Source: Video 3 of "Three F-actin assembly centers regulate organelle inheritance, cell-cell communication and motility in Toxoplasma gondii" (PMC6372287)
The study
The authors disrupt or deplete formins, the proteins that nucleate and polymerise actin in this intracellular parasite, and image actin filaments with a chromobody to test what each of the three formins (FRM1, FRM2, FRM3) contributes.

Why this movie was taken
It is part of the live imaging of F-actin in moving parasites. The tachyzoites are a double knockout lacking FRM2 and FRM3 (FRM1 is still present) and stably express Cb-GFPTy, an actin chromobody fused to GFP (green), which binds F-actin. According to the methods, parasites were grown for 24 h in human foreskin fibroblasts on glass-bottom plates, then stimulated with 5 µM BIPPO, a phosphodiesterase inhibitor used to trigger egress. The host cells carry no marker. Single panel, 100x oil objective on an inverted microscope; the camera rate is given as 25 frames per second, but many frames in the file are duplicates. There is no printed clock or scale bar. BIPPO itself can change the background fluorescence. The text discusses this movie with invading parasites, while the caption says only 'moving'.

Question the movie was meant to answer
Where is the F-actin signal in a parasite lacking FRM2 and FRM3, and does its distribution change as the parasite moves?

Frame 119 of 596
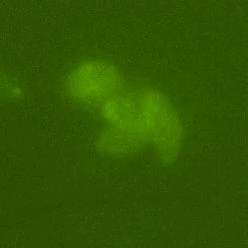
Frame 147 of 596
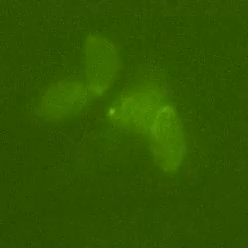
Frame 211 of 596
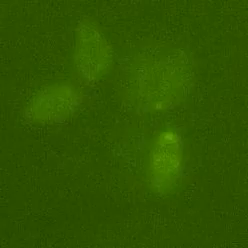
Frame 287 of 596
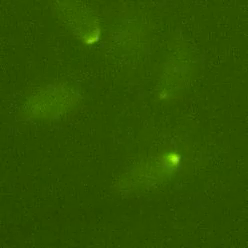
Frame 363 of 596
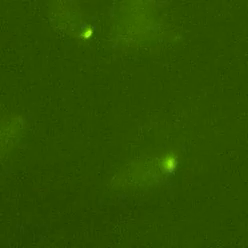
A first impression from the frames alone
A chromobody-poor compartment lies between the junction-like band and the basal cap during entry, and may be the nucleus held behind the constriction. Seen: at frames 204-211 the far-flank parasite has a paler zone between its basal patch and the brighter midbody. At frame 255 the pair's advancing parasite has a darker centre enclosed by a crescent at the base, brighter sides and the band in front. The basal signal then intensifies as this compartment shortens (frames 255-287). Known: the tachyzoite nucleus lies toward the basal half, and other work (PMC6893294) links posterior F-actin to passage of the nucleus through the junction. Inference: the pale compartment is the nucleus, and FRM2 and FRM3 are not needed to build actin behind it. Neither the notes nor the summary interpret this zone as an organelle. It could also be a gap between two bright structures made visible by blur.

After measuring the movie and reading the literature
Dim gap between two bright actin structures
In 2 of 2 Toxoplasma parasites that push forward here, a slightly dimmer stretch lies between the travelling actin band and the bright rear cap, but it is close to ordinary cell-body brightness and closes as the band arrives, and without a nuclear marker the movie cannot say whether it is the nucleus.

The test that would decide this, a nuclear marker in the mutant during entry, does not exist in these files. What follows concerns two parasites in one movie.

Both parasites (2 of 2) show a minimum between the basal F-actin cap and a travelling band. In the far-flank parasite at frame 204 the cap, minimum and band read 65, 33 and 47 counts; in the other at frame 252, 42, 18 and 26. Background noise is 0.6 counts. The zone is shallow: 0.89 and 0.84 of the earlier body level, and 0.90 and 1.07 of the body ahead of the band. Neither shows a dark centre with brighter sides.

The gap closes as the band nears, its minimum staying near halfway between cap and band, and the same stretch was nearly flat before it opened. These favour ordinary cell body seen between two bright structures. Several measurements do not. A simulated nucleus excluding 10% of the label fits some frames of the first parasite; only exclusion of about 30% or more looks too deep. In the simulation the position of the minimum does not separate the readings. Added-dip fits were slightly better in all 13 frames, with three more parameters. One non-entering neighbour also has a shallow central dip. I therefore put the gap reading at 60% and the nucleus at 30%.

The link between basal build-up and shortening holds in one of two parasites. In the first, the cap stays at 60-67 while the gap closes and brightens after the band merges; in the second, it rises from 32 to 50 while the gap is closing.

None of the four other movies opened shows a clear travelling band in the frames viewed, so repetition is not testable. One still parasite in Video 5 has a dim middle between bright ends without a band.

The source paper already pictures the arrangement. Figure 6C is this same parasite, with cap, gap and ring at 27 seconds. Figure 7A shows a dim interior edged by pellicle staining between the RON4 junction and the cap in both strains, and Figure 9B draws it. Figure 5A shows diffuse label with no clear nuclear hole in resting mutants. In wild type, a marked nucleus between ring and posterior F-actin is known (PMC6893294).

Verdict: a true, shallow, already pictured gap. Its identity as the nucleus, and any holding at a constriction, are untested. Only that question in this mutant is left as new.

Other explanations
1. Nucleus behind the band, weakly excluding chromobody (about 30%). For: wild-type nuclei sit between junctional ring and posterior F-actin during entry (PMC6893294); 10% exclusion fits some frames of A; a non-entering neighbour, 1 of 1 measured, has a central dip (25 versus 28-30), which may itself be a nucleus or pellicle labelling. Against: no hole in the basal stretch before the gap opened (2 of 2), no central dip across the cell (0 of 2), and diffuse signal without a clear nuclear hole in resting FRM2/3-KO parasites (Figure 5A). "Held behind the constriction" is untested: no constriction or organelle was measured.
2. Pellicle-bound F-actin around a dim interior. Figure 7A shows this behind the RON4 ring in 2 of 2 example cells, one per strain. It overlaps with the preferred reading and with rival 1.
3. Focus or tilt alone (about 10%). The front ends defocus and A tilts, which can change brightness ratios; the gap and cap stay resolved. Noise and duplicate frames are excluded for the gap.

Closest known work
PMC6372287 (source, opened): same mutant, ring, dim rear interior and cap are pictured; it does not name the dim zone.
PMC6893294 (opened, passages): nearest for the interpretation. Wild-type parasites with a nuclear marker show the nucleus squeezed through the F-actin ring with cup-like posterior and perinuclear F-actin behind it. Same: order of ring, nucleus, posterior F-actin. Differs: nucleus marked; invasion mutants in the passages were myoA and adf, with no FRM2/3 test found there.
PMC10439200, PMC6688858, PMC5101828: titles and openings only, not opened.
What is left as new: only whether posterior and perinuclear F-actin forms behind the nucleus without FRM2/3, which this movie cannot show.

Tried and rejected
Fits with and without an added dip: body baseline and dip amplitude trade off, so not used to choose. Cross profiles for a hollow centre: none. Simulation over 0-50% exclusion: disfavours strong exclusion only; the first run tested only 50% and overstated the contrast. Physical gap size: not claimed, no scale bar in the movie. Second band-bearing parasite in Videos 1, 2, 4, 5: none in frames viewed.

